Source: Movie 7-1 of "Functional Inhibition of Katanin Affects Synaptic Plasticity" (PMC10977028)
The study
The authors culture hippocampal neurons from embryonic day 16 mice, express a dominant-negative, ATPase-deficient katanin subunit (GFP-p60DEID) or GFP/EGFP as control, and test whether katanin matters for microtubules, dendritic spines and synapses.

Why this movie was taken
It is the example recording for live imaging of microtubule growth around dendritic spines. Neurons were co-transfected at DIV12 with EB3-Tomato and either EGFP or EGFP-p60DEID and imaged at DIV14 on a spinning disk microscope. EB3 binds growing microtubule plus ends, which can appear as moving bright spots (comets); diffuse EB3-Tomato also fills the cell and shows its outline. One grayscale panel, presumably the EB3-Tomato channel; the GFP channel is not shown. The caption does not say which construct this cell carries. The methods give 2 s between frames for 300 frames (10 min); this file has 50 frames, probably an excerpt, played at 7 frames/s. No clock, scale bar or arrow is visible in the first and last frames.

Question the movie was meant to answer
How does the EB3-Tomato signal behave over time, and where, in the dendrite and any protrusions from it?

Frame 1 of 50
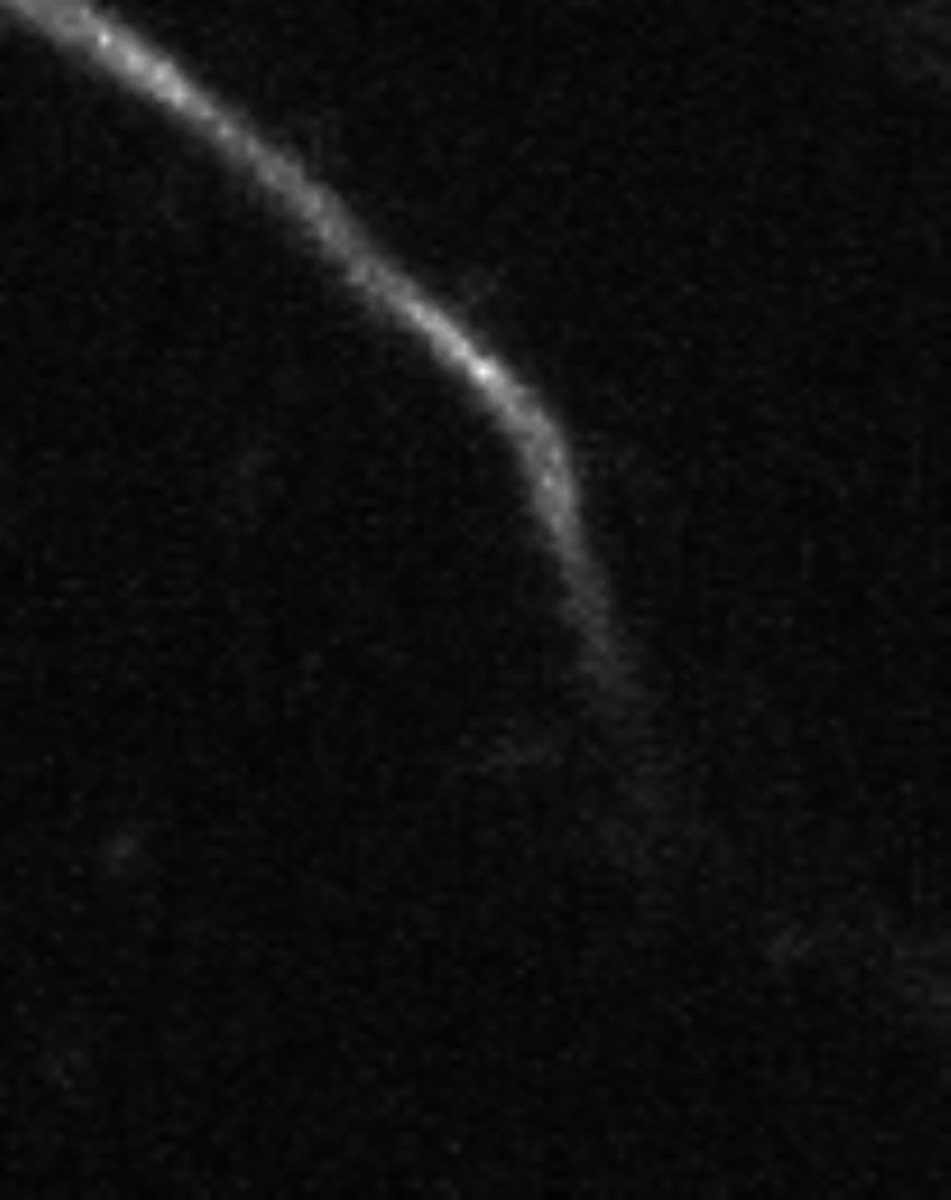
A hippocampal dendrite keeps a bundle of microtubules in its shaft as scaffold and transport track, and many of their plus ends keep switching between growth and shrinkage. EB3 recognises the freshly added, GTP-like tubulin at a growing end and leaves as that lattice matures, so a comet marks a microtubule only while it polymerises. In other work on cultured neurons, growing ends occasionally enter actin-rich spines from the shaft, briefly and often linked to synaptic activity. Katanin cuts microtubules, which can destroy them or create new ends to grow from. Dominant-negative p60 should blunt that cutting, but which construct this cell carries is unknown.

Here the dendrite runs as a single unbranched shaft filled with EB3-Tomato, much of it probably unbound or weakly lattice-bound. Within it, EB3 is concentrated in a compact spot just before the bend, with weaker spots beyond the bend and further back along the shaft. These are candidate growing ends, though only movement can separate them from local accumulations. Beside the brightest spot, a very faint wisp leaves the shaft, possibly a thin spine or filopodium holding little EB3. Past the bend the signal fades, probably because the dendrite thins or leaves the focal plane.

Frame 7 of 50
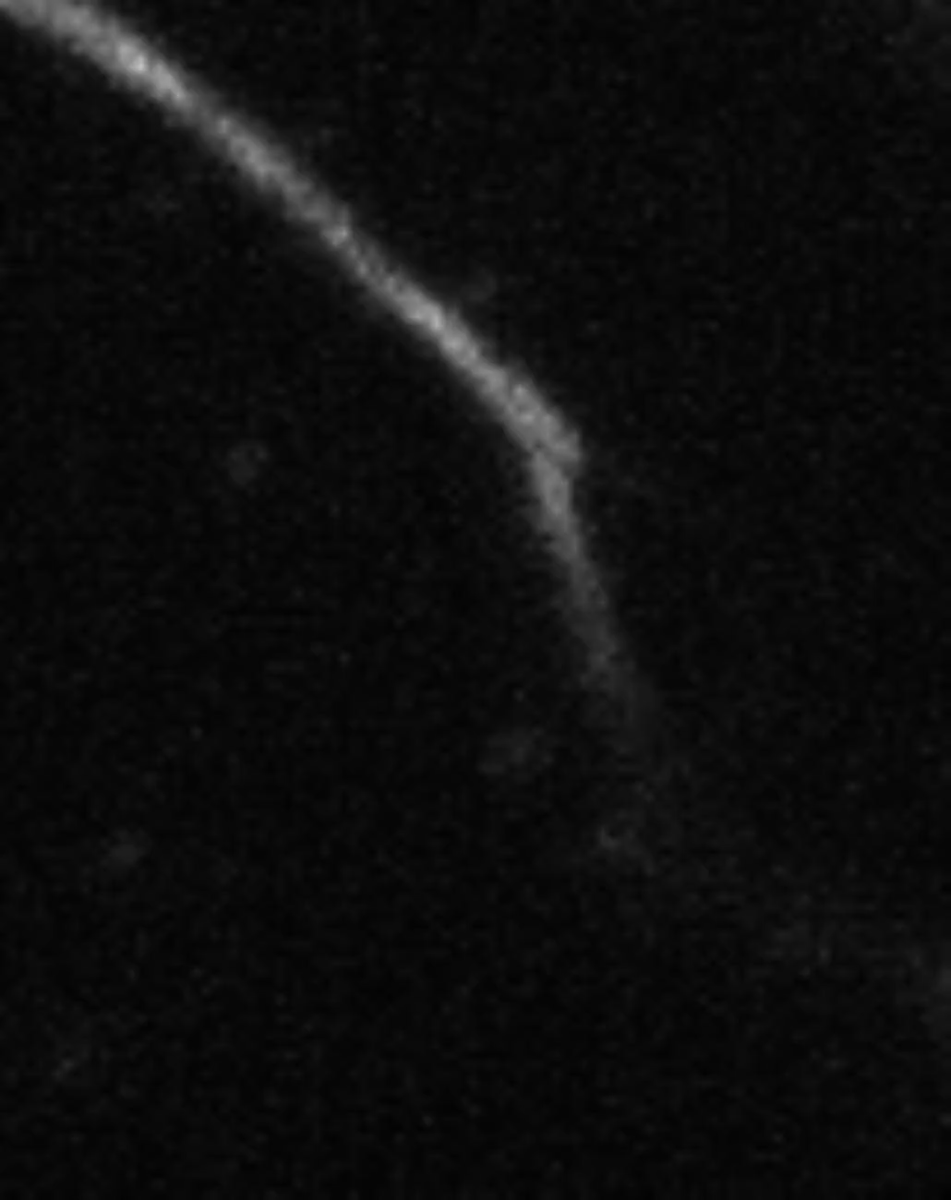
A microtubule is probably growing along the shaft into the outer corner of the bend. The compact EB3 spot noted earlier advances over frames 1 to 4, then dims but stays traceable as extra EB3 moving onto the outer side of the bend, where it lies by frames 6 and 7. Steady one-way advance favours a growing plus end over a fixed accumulation.

The dendrite also changes shape there: the outer corner sharpens, and by frame 7 EB3 fills a short, blunt stub that continues the line of the shaft leading into it. A stiff microtubule may be growing straight on instead of following the turn. A dim patch just outside the bend is already detectable in frames 2 to 5, so a faint protrusion probably stood there before EB3 reached the corner. Actin-driven extension holding soluble EB3-Tomato remains possible for the stub.

Well back in the shaft, a weaker EB3 patch also advances toward the bend from frame 3, probably a second growing end. The wisp persists as a dim blob without clear EB3 entry.

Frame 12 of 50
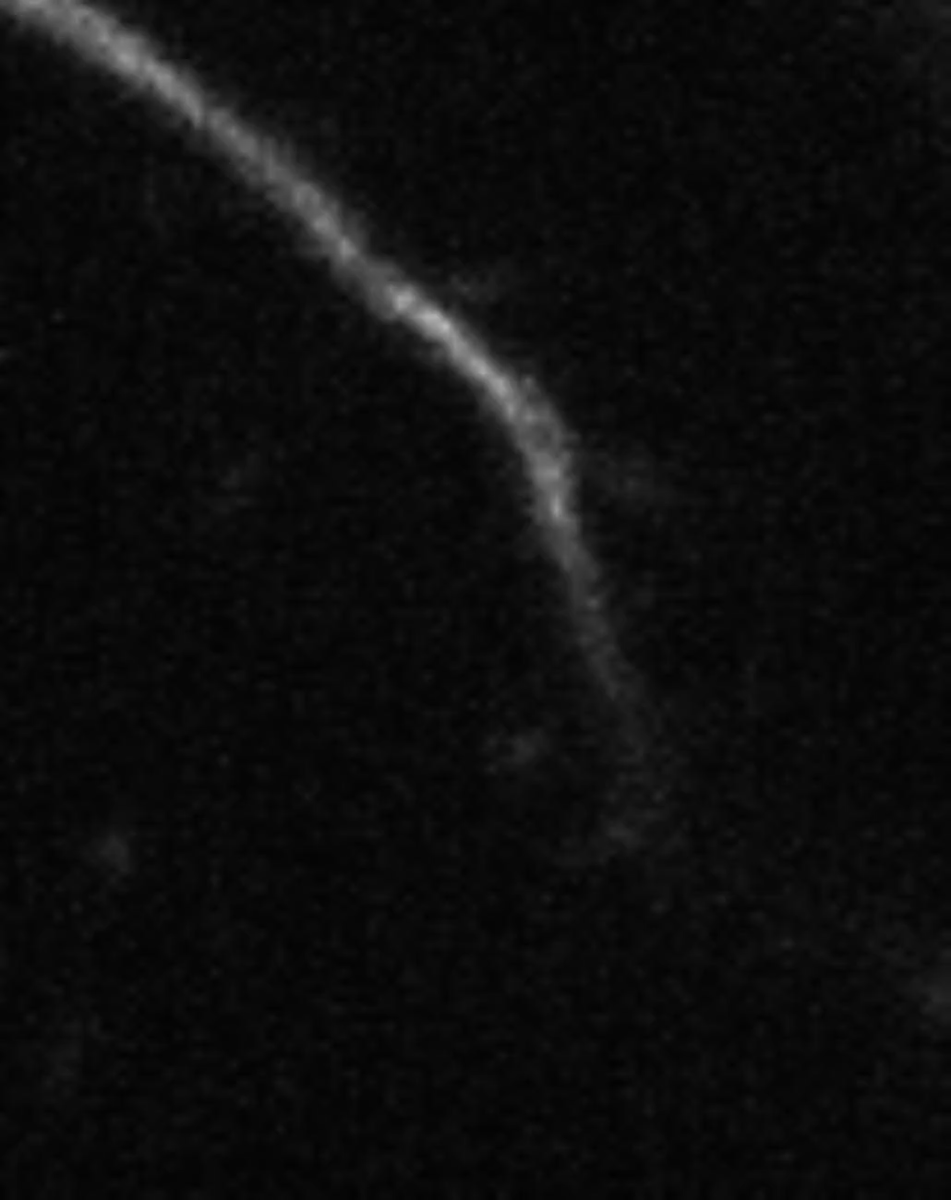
A growing microtubule plus end has probably left the shaft and entered the protrusion at the bend. EB3 bulges outward at the corner in frame 8, stands as a distinct spot just outside the shaft in frame 9, and moves further out over frames 10 and 11; by frame 12 it is dimmer but no closer to the shaft, while the bend becomes smooth again. This continues the path of the end followed to the corner, which strengthens the straight-on growth reading.

The sequence fits a comet: EB3 rides the end while tubulin is added and leaves when growth slows. The dim patch seen outside the bend before EB3 arrived suggests that the end entered an existing spine or filopodium, which weakens simple extension of a new one. A protrusion that moved, filled with soluble EB3-Tomato or came into focus cannot be excluded without a membrane marker.

The second end, well back in the shaft, keeps advancing toward the bend until about frame 12, by about half a shaft width per frame. Beside the wisp, EB3 stays concentrated in the shaft without a clear advance, and the wisp shows no clear entry.

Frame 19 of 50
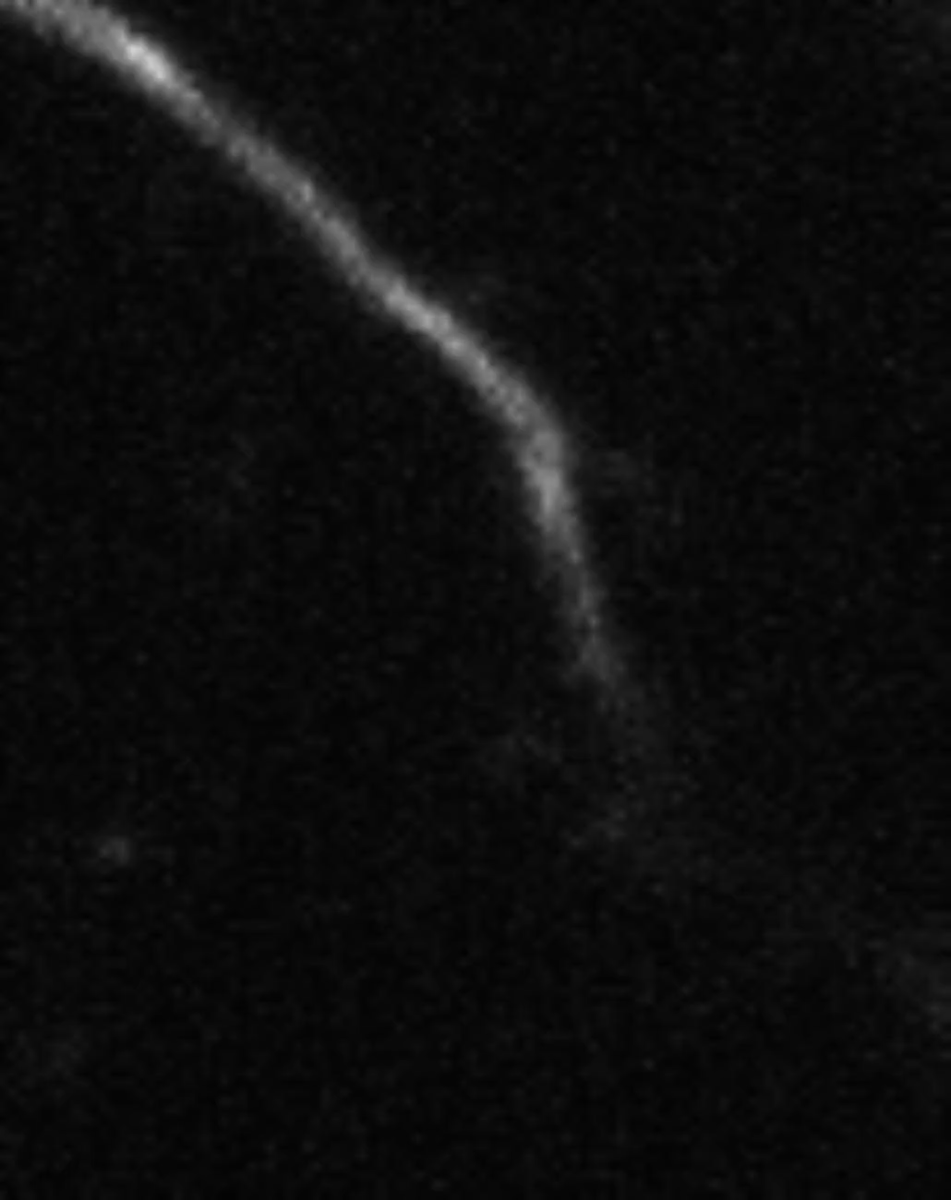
The EB3 in the protrusion at the bend travels further out before it disperses, as a plus end growing toward the tip would carry it. After dimming at frame 12 the patch is clear again in frames 13 and 14, further from the shaft, where the dim protrusion had reached before. From frame 15 it weakens and spreads along the protrusion, without a distinct spot returning to the shaft. Growth may have stopped and released EB3, leaving soluble EB3-Tomato in a spine head or filopodium tip. The microtubule itself could remain unseen: in other hippocampal neurons tubulin-labelled microtubules stay in spines for about 2.5 minutes (PMC5411814).

A new microtubule plus end has probably started growing, or grown into view, in the shaft well back from the bend. EB3 gathers into a compact spot by frame 18 and has stepped toward the bend in frame 19. One step is weak evidence, but a continued advance would confirm a comet heading the same way as the first.

EB3 remains concentrated beside the wisp without clear net advance.

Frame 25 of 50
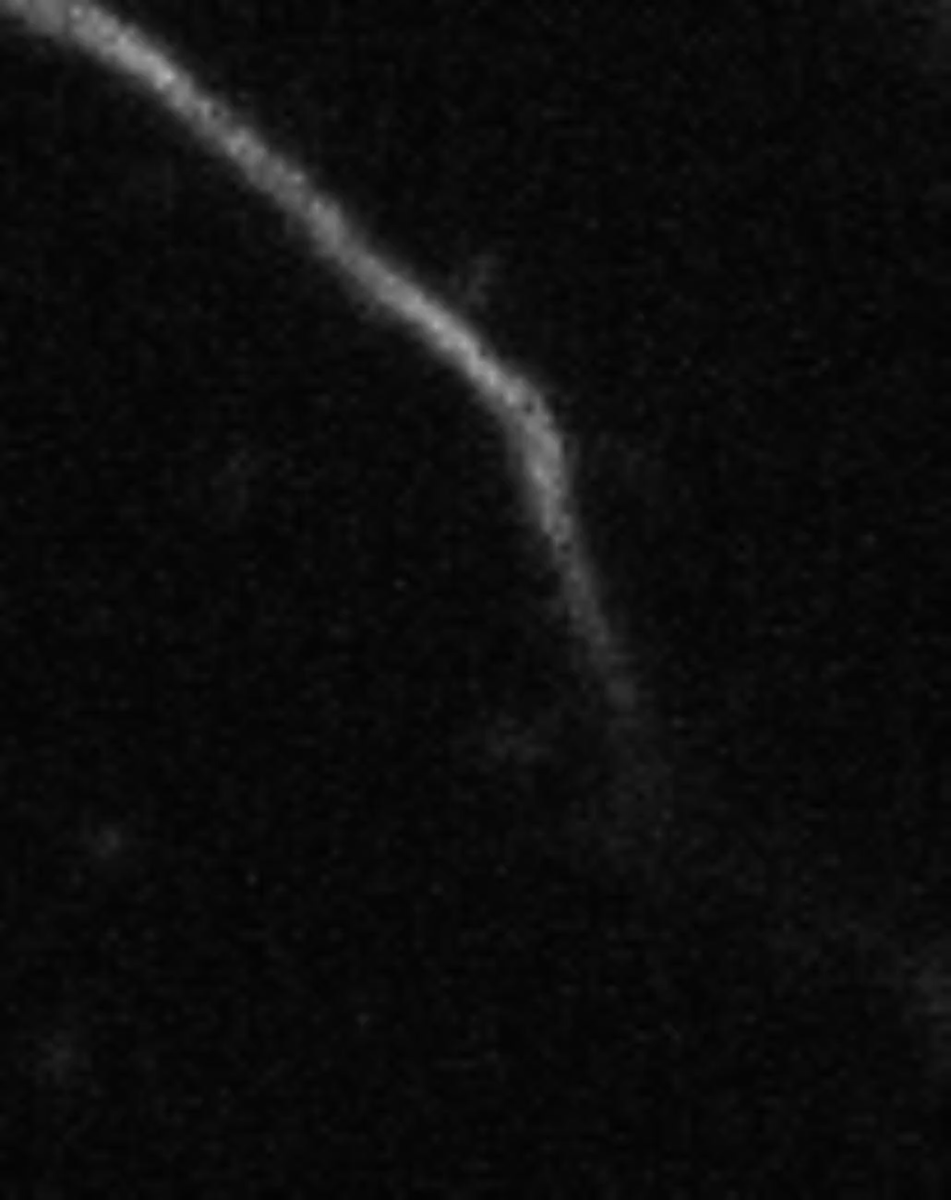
The microtubule end suspected well back in the shaft is growing toward the bend at a steady pace, which makes it the clearest comet so far in that direction. Its EB3 spot advances in every frame from 20 to 25, by about half a shaft width each time. Such constant speed is expected of continuous tubulin addition and is hard to explain by a local accumulation. The spot is brightest around frame 22 and then weakens through frames 24 and 25, so growth may be slowing as EB3 leaves, or the end may be leaving focus; shrinkage itself is not visible.

Beside the wisp, EB3 in the shaft still varies without a trackable advance, as overlapping ends or dense microtubules would allow. The wisp becomes clearer by frame 25, with a thin connection toward the shaft. Soluble EB3-Tomato in a spine or filopodium moving or coming into focus could explain this; an entering microtubule is possible, but no comet crosses its base.

The protrusion at the bend keeps losing EB3 and is barely detectable, without convincing re-entry.

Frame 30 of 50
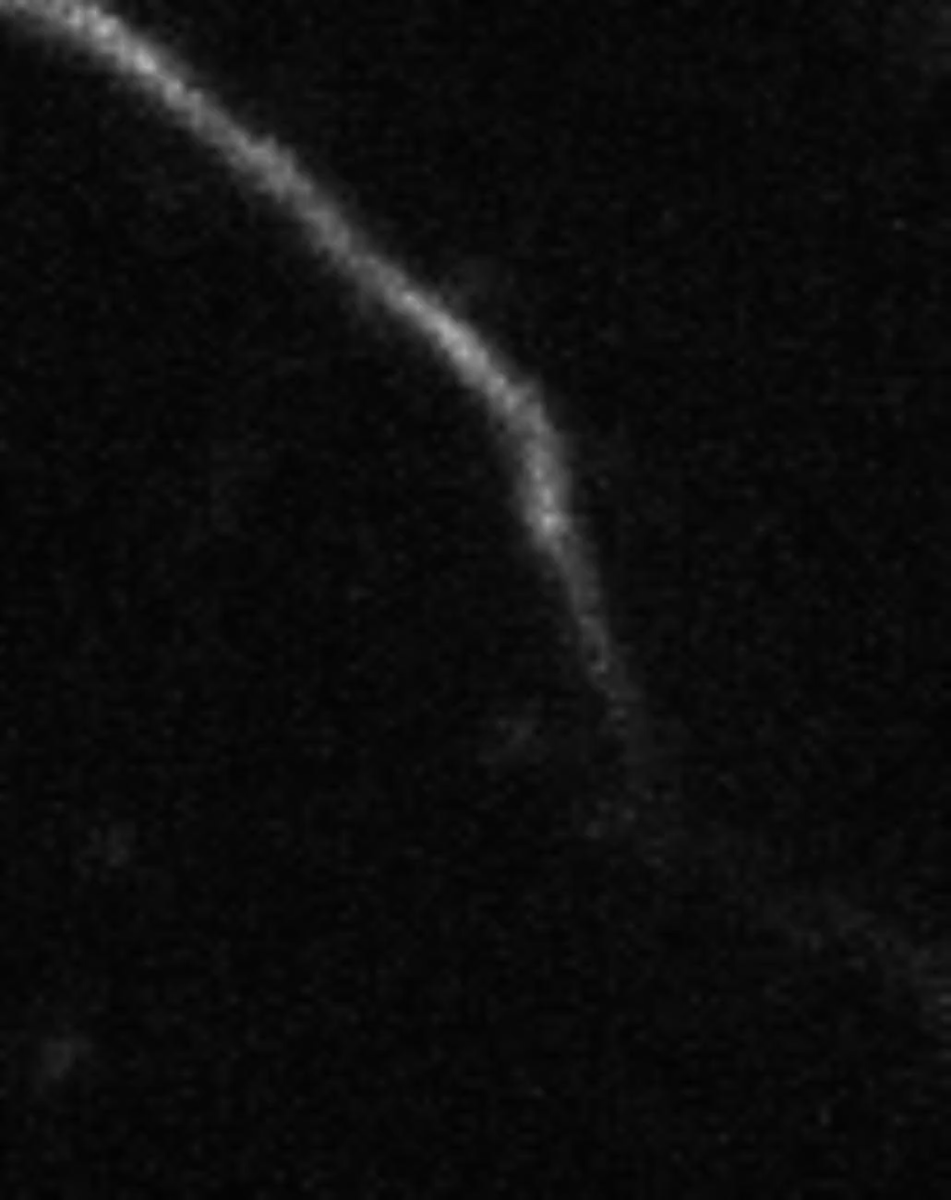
Microtubule growth continues within the shaft, with no visible entry into a protrusion. Past the bend, a weak EB3 spot in the dim, thinning stretch edges toward the bend over frames 26 to 29 and stands out as a compact spot in frame 30. This is probably a plus end growing in the opposite direction to the earlier comets, which would mean mixed polarity in this dendrite, though its faint early path needs further movement to confirm it.

Beside the wisp, EB3 condenses into a compact spot by frame 27, edges toward the bend by frame 29, then becomes more diffuse. A slowly growing end could do this, but the shift is small, so successive ends in a crowded bundle remain equally plausible. Well back in the shaft, a distinct spot appears in frame 29 a little beyond where the previous comet faded. It may be the same end after slowing, or another.

The wisp loses its thin connection and fades to a dim blob, without a comet crossing its base. The protrusion at the bend is lost to background by about frame 28, so it has withdrawn, left focus or emptied of EB3-Tomato.

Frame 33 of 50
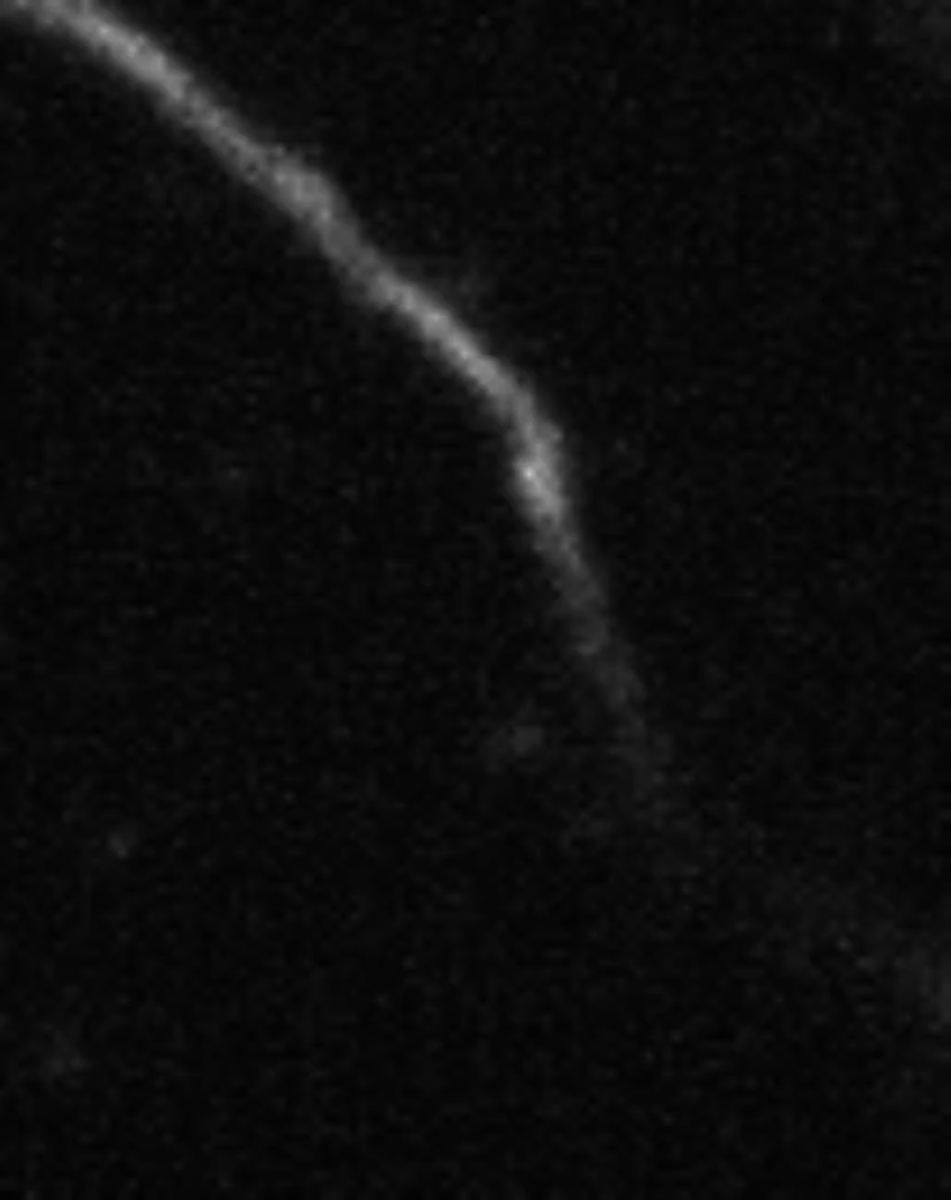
A microtubule end just past the bend is growing back toward it, opposite to the earlier comets. The EB3 spot seen there in frame 30 stays compact and takes nearly equal steps toward the bend in frames 31, 32 and 33, each about half a shaft width, while the shaft stays nearly in place. This regular advance makes it a convincing comet rather than fluctuating signal. Dendrites of other vertebrate neurons hold mixed-polarity bundles (PMC12718633), so comets moving both ways would fit.

Well back in the shaft, EB3 fills a slightly swollen stretch that moves toward the bend between frames 31 and 33. One or several growing ends could be passing, but the widening could also be an organelle or a local shape change carrying soluble EB3-Tomato.

Beside the wisp, EB3 in the shaft shifts without a single traceable spot. The wisp sharpens briefly in frame 31 and fades again, without a comet crossing its base.

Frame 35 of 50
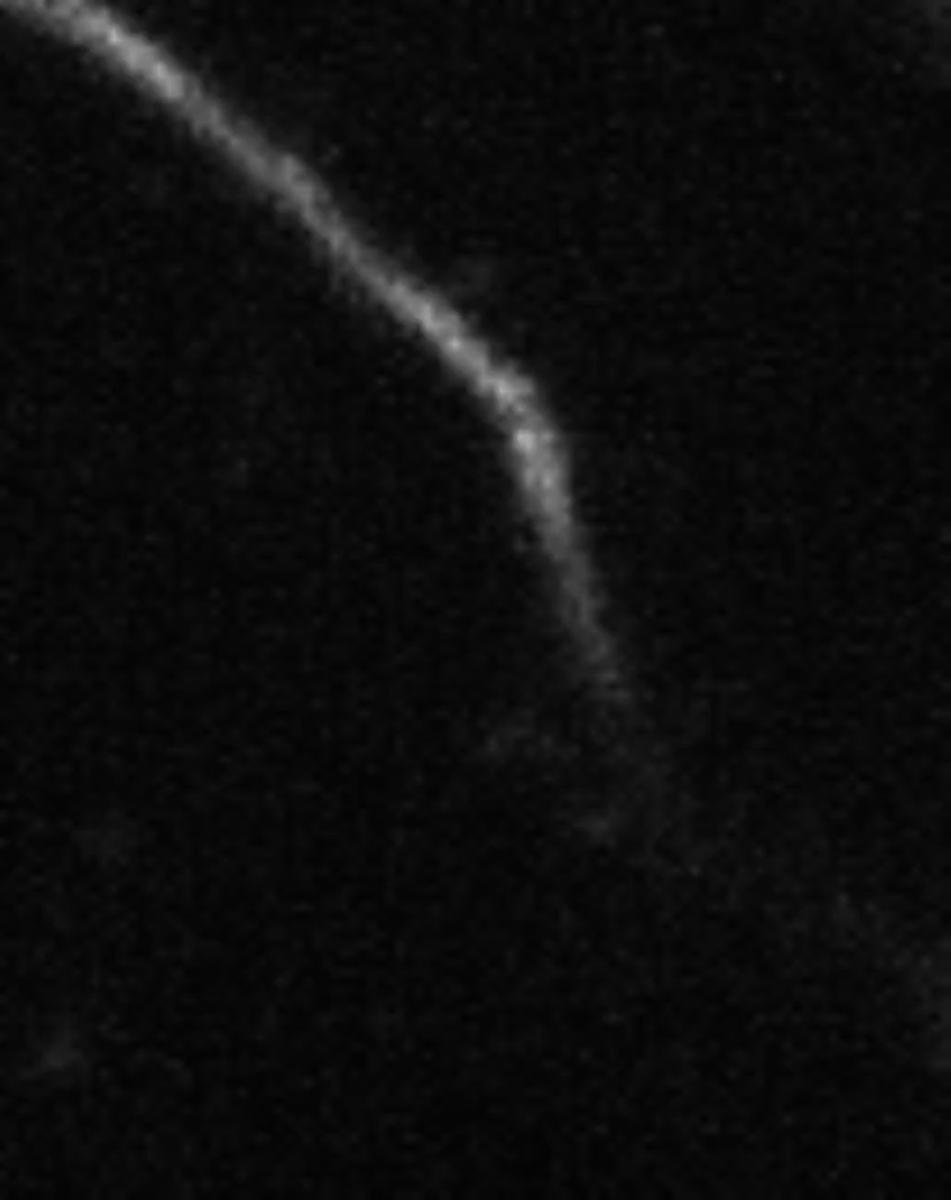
The microtubule end past the bend keeps adding tubulin and has now grown almost into the bend, still opposite in direction to the earlier comets. Its compact EB3 spot advances in both frames 34 and 35 at about the same pace as before, while the bend itself shifts much less. Steady one-way movement over six frames supports a comet over local fluctuation. The spot stays along the inner side of the shaft, and EB3 trails behind it, perhaps on other ends, on maturing lattice or soluble.

Well back in the shaft, the EB3 in the swollen stretch stops advancing and fades nearly in place as the dendrite straightens. An end that paused would lose EB3 in this way, but a transient shape change carrying soluble EB3-Tomato explains it equally well.

Beside the wisp, EB3 spreads along the shaft without a clearly traceable end. The wisp stays dim, and no comet crosses its base.

